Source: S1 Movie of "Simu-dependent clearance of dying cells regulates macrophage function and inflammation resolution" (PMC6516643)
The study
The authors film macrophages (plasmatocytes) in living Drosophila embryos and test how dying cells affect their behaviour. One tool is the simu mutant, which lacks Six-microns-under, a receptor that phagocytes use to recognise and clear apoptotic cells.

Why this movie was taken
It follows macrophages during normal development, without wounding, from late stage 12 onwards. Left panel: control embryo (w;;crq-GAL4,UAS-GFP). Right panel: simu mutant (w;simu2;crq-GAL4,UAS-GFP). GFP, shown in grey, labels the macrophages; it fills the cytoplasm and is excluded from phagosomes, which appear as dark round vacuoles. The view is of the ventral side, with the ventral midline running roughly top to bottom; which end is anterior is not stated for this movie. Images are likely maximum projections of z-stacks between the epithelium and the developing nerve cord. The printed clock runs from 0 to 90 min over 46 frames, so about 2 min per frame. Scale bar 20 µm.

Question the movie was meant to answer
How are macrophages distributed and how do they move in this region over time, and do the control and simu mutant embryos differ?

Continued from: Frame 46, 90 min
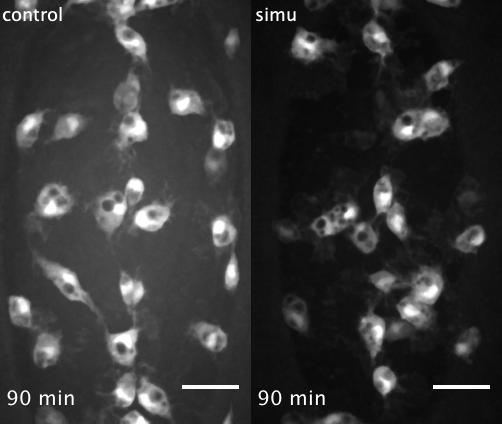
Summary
Embryonic macrophages both migrate and scavenge. At 0 min they form a midline file in both embryos, many as end-to-end spindles, with few cells at the sides. From 2–10 min control cells begin leaving, and by 14 min traffic runs both ways; simu cells also move outward by 14 min. Dispersal is therefore a net drift built from repeated exits, returns and partner swaps. It is also patterned: over the movie, cells beside the midline gather at levels about 30–37 µm apart in both embryos, matching the rib-like routes known from other work (PMC5300050), and in the control the midline between these levels has regular spots that cells seldom cover. Protrusions often precede body movement, which fits adhesion followed by rear contraction, though neither is labelled. Some contacts end in retreat, fitting the contact repulsion known in these cells, while others persist. Vacuole-laden cells, probably carrying corpses, still travel 10–17 µm within a few minutes in both embryos. By 48 min the control has cells on both sides of a thinner file, and by 90 min it has a midline row flanked by lateral cells. Simu macrophages also spread, reaching both sides by 90 min, but remain more irregularly grouped.

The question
The movie answers this partly. It shows clearly that macrophages go from a midline file (0 min) to midline plus both sides (48, 90 min), through constant two-way crawling along repeated side routes, and that losing Simu blocks neither dispersal nor motility (the long exit by 56 min; 70 and 90 min). Whether the genotypes differ in degree stays open. The share of visible cells off the midline rises in both, from about 0.2 to 0.5 in the control and 0.15 to 0.4 in simu (first 10 min versus last 20 min). Well-separated cells step a median of about 3.0 µm per 2 min in the control and 2.6 µm in simu. Both contrasts favour the control slightly, but simu exits were the clearer ones at 52 min, simu cells started fewer and dimmer, and dim or touching cells are easily miscounted. One embryo each cannot establish a difference in speed or distribution.

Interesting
1. Many simu macrophages hold several vacuoles, conspicuously at 48 and 70 min. Such vacuoles typically contain engulfed apoptotic cells (PMC7428013). Other receptors, such as Draper, may sustain uptake, or phagosomes may resolve slowly. I am confident of the vacuoles but unsure of their contents here. Cleaved-caspase and lysosomal markers, with counts of engulfed and free corpses and a simu;draper double mutant, would test this.

2. Contacts end differently: one control pair splits at 48 min, while a simu pair presses together at 90 min. Repulsion may depend on contact geometry or polarity; in other work it follows contact between lamellae but not contact with another cell's rear or with a static cell (PMC4398973). My confidence is moderate, because chance turning and depth overlap could mimic both outcomes. Three-dimensional tracking with microtubule and actin labels, compared with randomised tracks, would help.

3. The control midline has cell-poor spots about 35 µm apart, including the oval gap that processes skirt from 44 to 70 min, and side traffic concentrates at the levels between them. A segmentally repeated attachment or obstacle may split the file and channel cells sideways. I am fairly confident of the spacing but unsure of the cause, since no tissue is labelled. Labelled laminin, epidermis and nerve cord would show what occupies the spots.

4. A control lateral spindle stretches parallel to the midline at 70 min, then slides about 12 µm toward its partner by 74 min. It may follow a lateral track or pull on its neighbour. This is one event, so my confidence is low. Labelled laminin and laser cutting of the link could separate these.

